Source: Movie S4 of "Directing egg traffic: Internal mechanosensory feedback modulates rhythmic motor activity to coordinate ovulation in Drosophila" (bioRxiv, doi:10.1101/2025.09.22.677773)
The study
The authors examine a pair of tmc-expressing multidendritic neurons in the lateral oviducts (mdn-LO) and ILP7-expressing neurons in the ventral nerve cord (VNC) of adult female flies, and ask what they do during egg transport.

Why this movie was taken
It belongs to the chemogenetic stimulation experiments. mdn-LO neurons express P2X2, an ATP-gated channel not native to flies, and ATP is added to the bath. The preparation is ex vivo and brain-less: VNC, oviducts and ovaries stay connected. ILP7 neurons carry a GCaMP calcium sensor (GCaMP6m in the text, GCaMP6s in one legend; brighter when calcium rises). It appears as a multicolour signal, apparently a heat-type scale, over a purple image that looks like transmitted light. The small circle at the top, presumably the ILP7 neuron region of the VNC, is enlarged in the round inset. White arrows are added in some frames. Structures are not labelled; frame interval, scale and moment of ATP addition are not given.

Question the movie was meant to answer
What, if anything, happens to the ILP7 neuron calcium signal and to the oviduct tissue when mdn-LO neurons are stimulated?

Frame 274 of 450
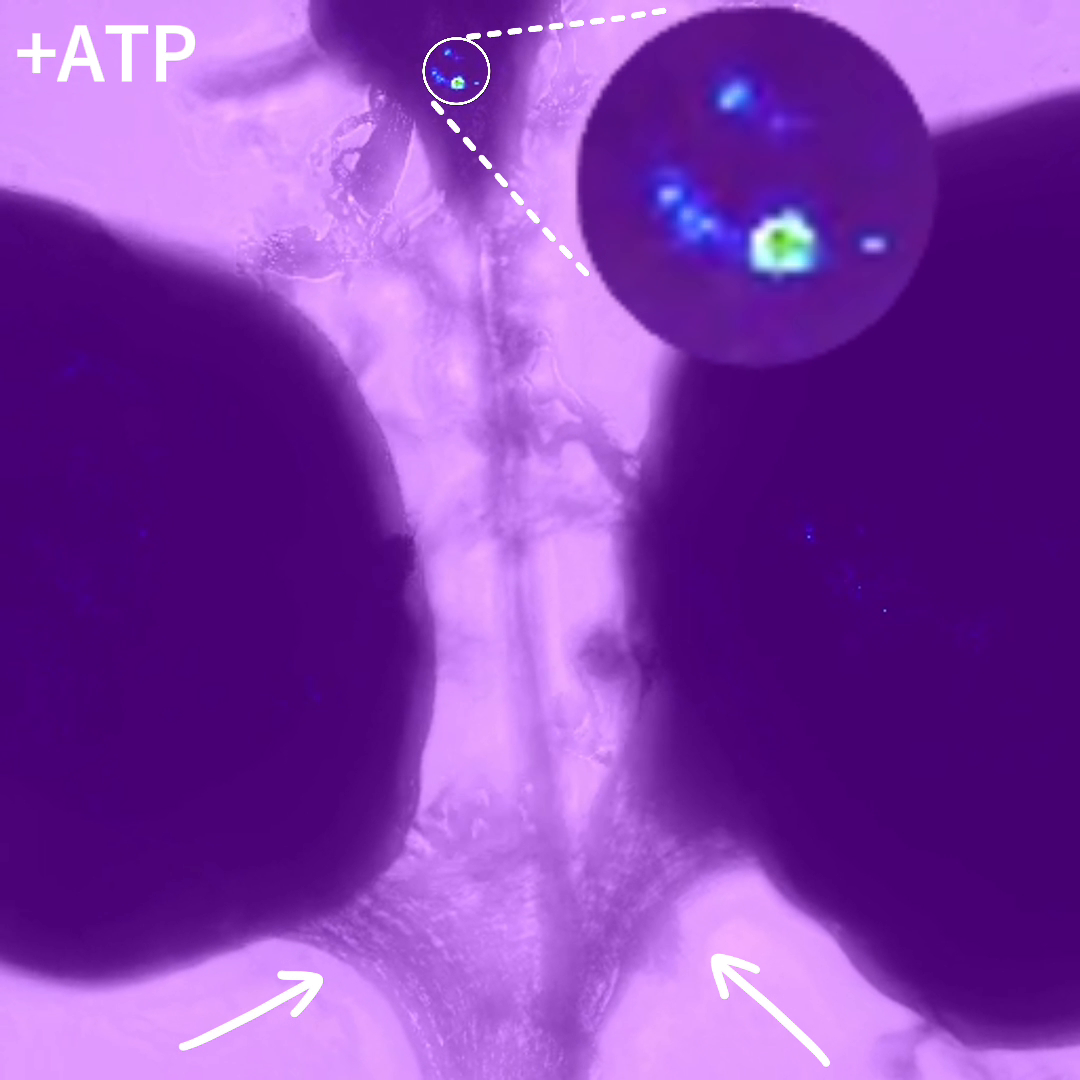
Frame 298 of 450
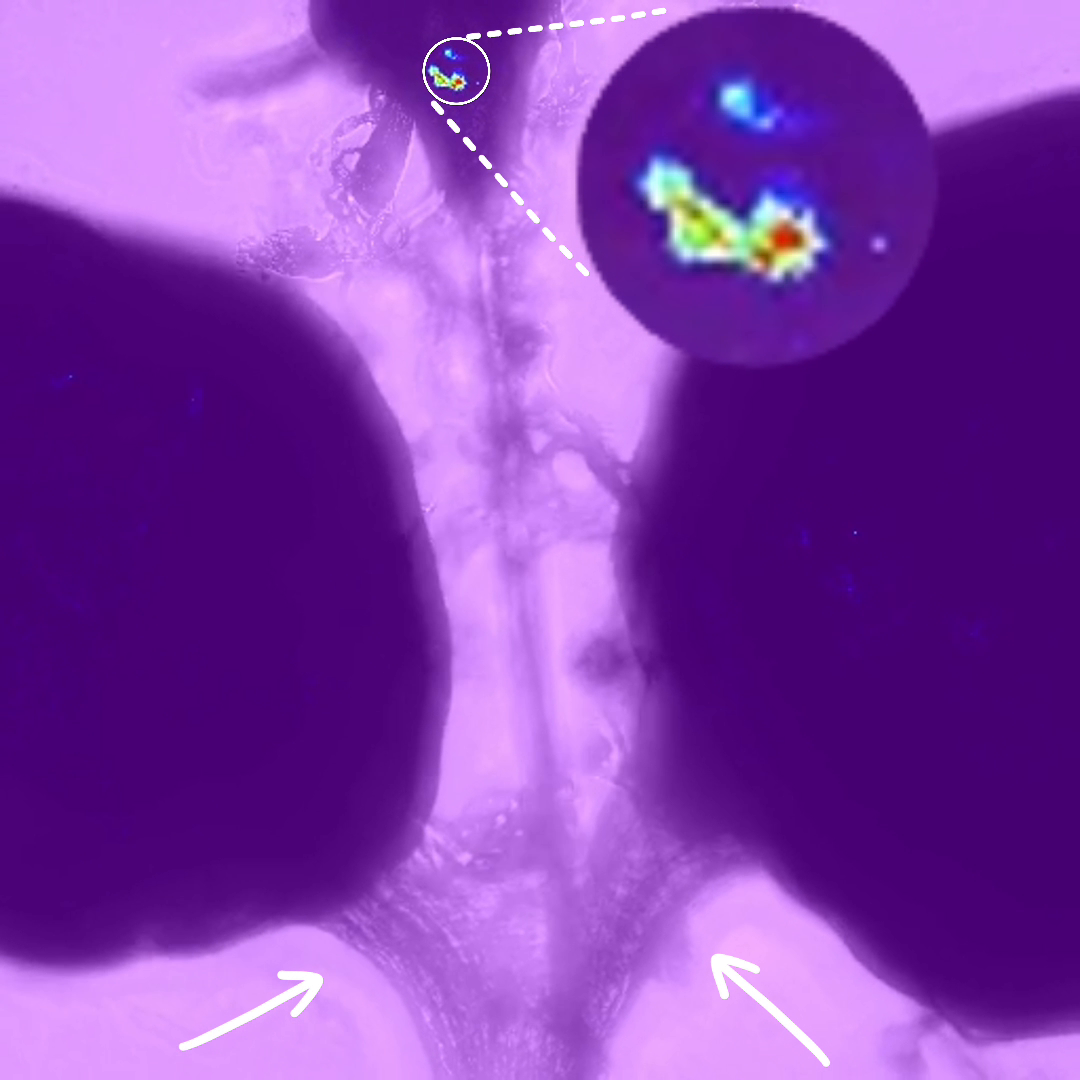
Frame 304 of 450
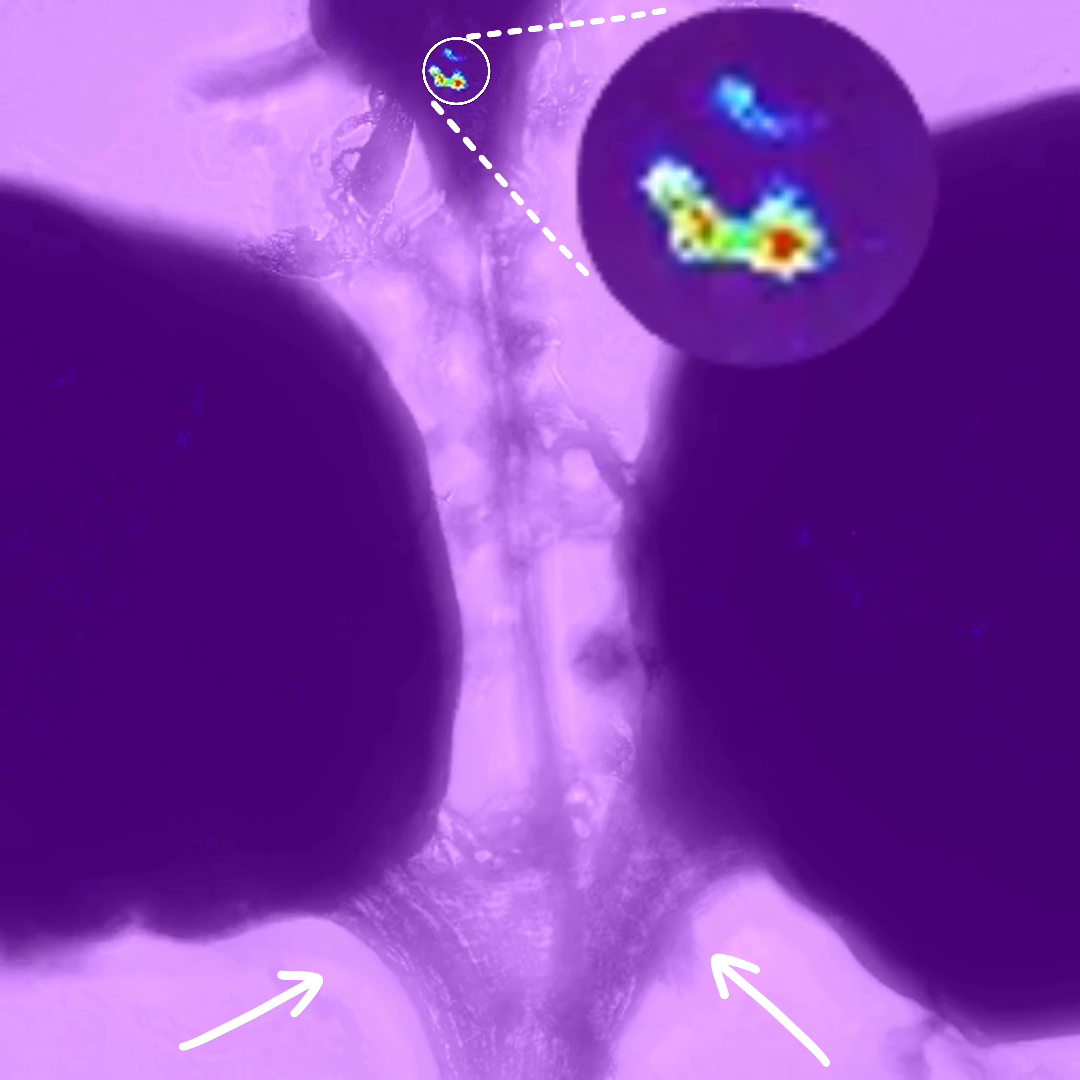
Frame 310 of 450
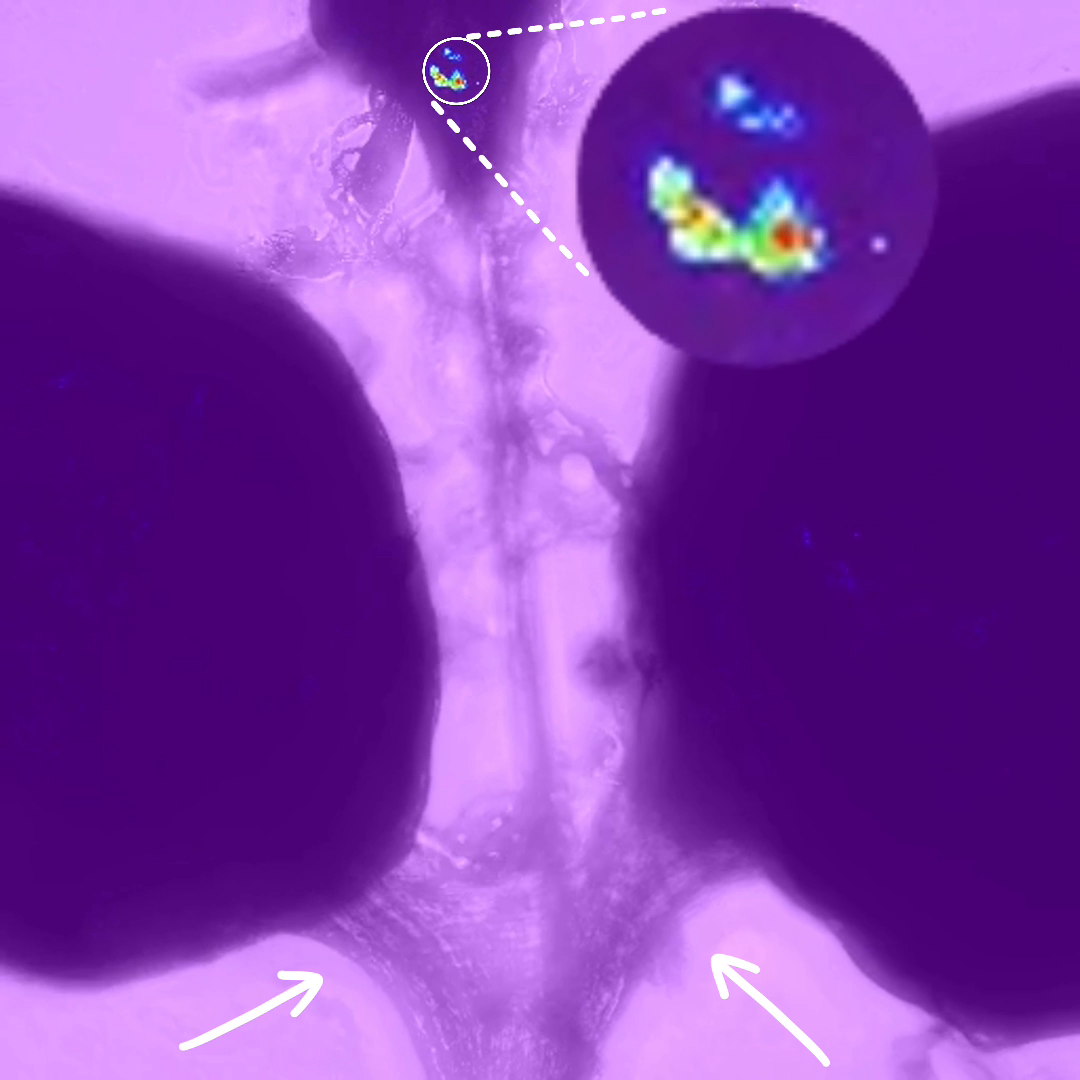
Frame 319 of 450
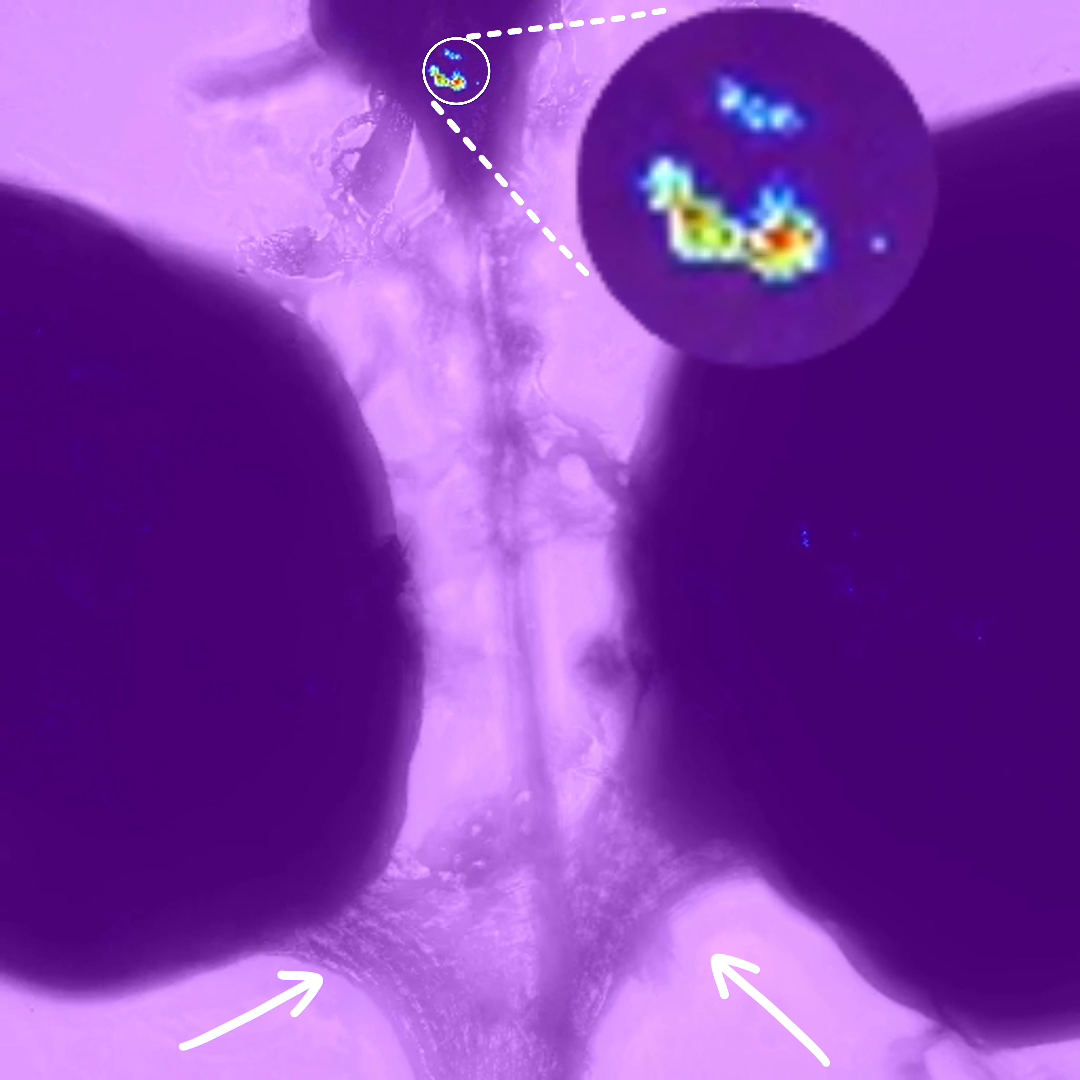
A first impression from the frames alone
Late, switch-like ILP7 activation that holds as a long plateau. Frames: about 60 frames after the +ATP label, GCaMP climbs within about ten frames at two neighbouring sites, which join and stay far above baseline to the end with only a slow decline. Baseline flicker over more than 220 frames never approaches this. A ligand-gated channel opens quickly once ATP arrives (established knowledge), so the long lag followed by a sharp joint rise suggests a threshold. Inference: slow ATP penetration, recurrent excitation or coupling among ILP7 cells, peptide feedback, or a spontaneous transition into an active state. A persistent state would suit keeping the duct active through an entire egg passage after a brief stretch cue.

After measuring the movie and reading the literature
Late, lasting ILP7 rise is already plotted
When sensory neurons of the fly's egg duct are stimulated with ATP, a group of nerve-cord neurons lights up late and stays bright, as the paper's own averaged graphs show; in this one movie the tissue also starts moving well before that rise, for reasons the movie cannot settle.

Untested first: this movie has no mdn-LO signal, no marker of ATP arrival, no washout, and no vehicle or cut-nerve companion. Whether the delay means a threshold, or the hold a self-sustaining state, cannot be told.

What is seen, in 1 of 1 ATP movie and 3 of 3 ILP7 regions, is a late, lasting calcium rise. The '+ATP' label is on from frame 224 to 282; sustained onset is at 286, 289 and 291. The rise takes 9-20 frames from 10 to 90 %, and the early foot depends on how colours are converted. No earlier 15-frame change comes near it, and cord position, sharpness and background are steady. About a third of the frames are repeats, so the lag is about 41 acquisitions. 'Plateau' is too uniform a word: at the end the right soma keeps 43 % of its rise, the left chain 80 %, and the upper cells are still climbing.

The tissue moves first. The left ovary edge and oviduct region shift from about 230-232, some 54 frames before the step, and the authors' arrows appear at 244. That movement cannot be caused by the large ILP7 rise. It could be contraction by another route or disturbance from adding liquid. Against a clean ATP effect, one right-ovary edge and oviduct sharpness change slightly before the label, and a small swing at 282-288 means the later slow cycles do not begin strictly after the step.

The simplest account is continuing ATP drive with slow arrival or slow onset: ATP is added to the bath, no washout appears in the passages read, and P2X2 in fly neurons can respond tonically and with delay. Early movement counts against slow arrival if ATP caused it. Spontaneous switching is real: without ATP, S6 and S7 have high runs over 80 frames in 2 of 4 and 2 of 7 sites, partly drift. The n=5 averages and three controls still tie the big step to stimulation.

The paper already plots it. Fig. 5M and 5O jump at the end of the addition bar and decline slowly; cells 7-10 in 5N return quickly, which argues against one shared latch. In the passages read the authors do not discuss the delay, the persistence or the order.

Verdict: observation confirmed and in the source paper; interpretation untested. Only the measured order of events is left over, from one preparation.

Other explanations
(1) Threshold, recurrence or intrinsic bistability (about 15 %). For: onsets within 5 frames in 3 of 3 regions, steep rise, long hold. Against: stimulus not known to be withdrawn; regions decay differently (43 %, 80 %, 142 %); 5N is transient, so no shared latch. (2) Movement first, ILP7 second by stretch feedback (about 15 %). For: movement 230-232, step 286-291. Against: movement may be a pipetting disturbance; some right-edge and sharpness change precedes the label; vehicle gave no comparable ILP7 step; tissue was not scored in that control. (3) Spontaneous transition as the sole cause (about 7 %). For: fast rises and long high periods without ATP in S6/S7; pre-ATP creep of the left chain, also in 5M. Against: timing and controls. (4) Imaging artefact (<3 %): cord fixed, background flat, two colour inversions agree on the step.

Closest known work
Nearest: the source preprint itself (opened): same experiment, step and slow decline; what is left is only the measured order (movement about 54 frames ahead of the step, 1 of 1 movie) and unequal decay between regions. PMC7237442 (opened, passages): rat P2X2 in fly taste neurons, tonic and delayed-onset ATP responses; spikes in the expressing cell, not calcium downstream. PMC10356611 (opened, passages): oviDN calcium rises to threshold before egg deposition; different neurons and natural drive. PMC10713638 (opened, passages): abdominal ganglion egg-laying neurons; attributes oviduct contraction to glutamate; no ILP7 or GCaMP match returned. PMC11327148 (opened, search words found nothing). Not opened, abstracts only: PMC8613399 and PMC12644004 (mammalian motoneuron plateaus), PMC1526757 (ovary and oviduct muscle).

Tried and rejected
Artefact tests: repeated frames (146, no splice at the rise), cord drift and focus, background, label timing. Two colour inversions: hand-made, and from Movie S2's colour bar, whose fit is poor (mean RGB residual 54); they agree on the step but not on 10 % times. Cross-correlation of tissue with ILP7 during the hold: mostly weak; left-lower site +0.33 at zero lag and -0.47 at -12, not seen in the other regions, so no cycle-by-cycle coupling claimed. Automatic peak picking in S5/S6 also chose background points, ignored, and one S6 site (270,308) is nearly flat. Late jumps in nerve-region registration discarded; the exact-zero vertical oviduct shift is not trusted.

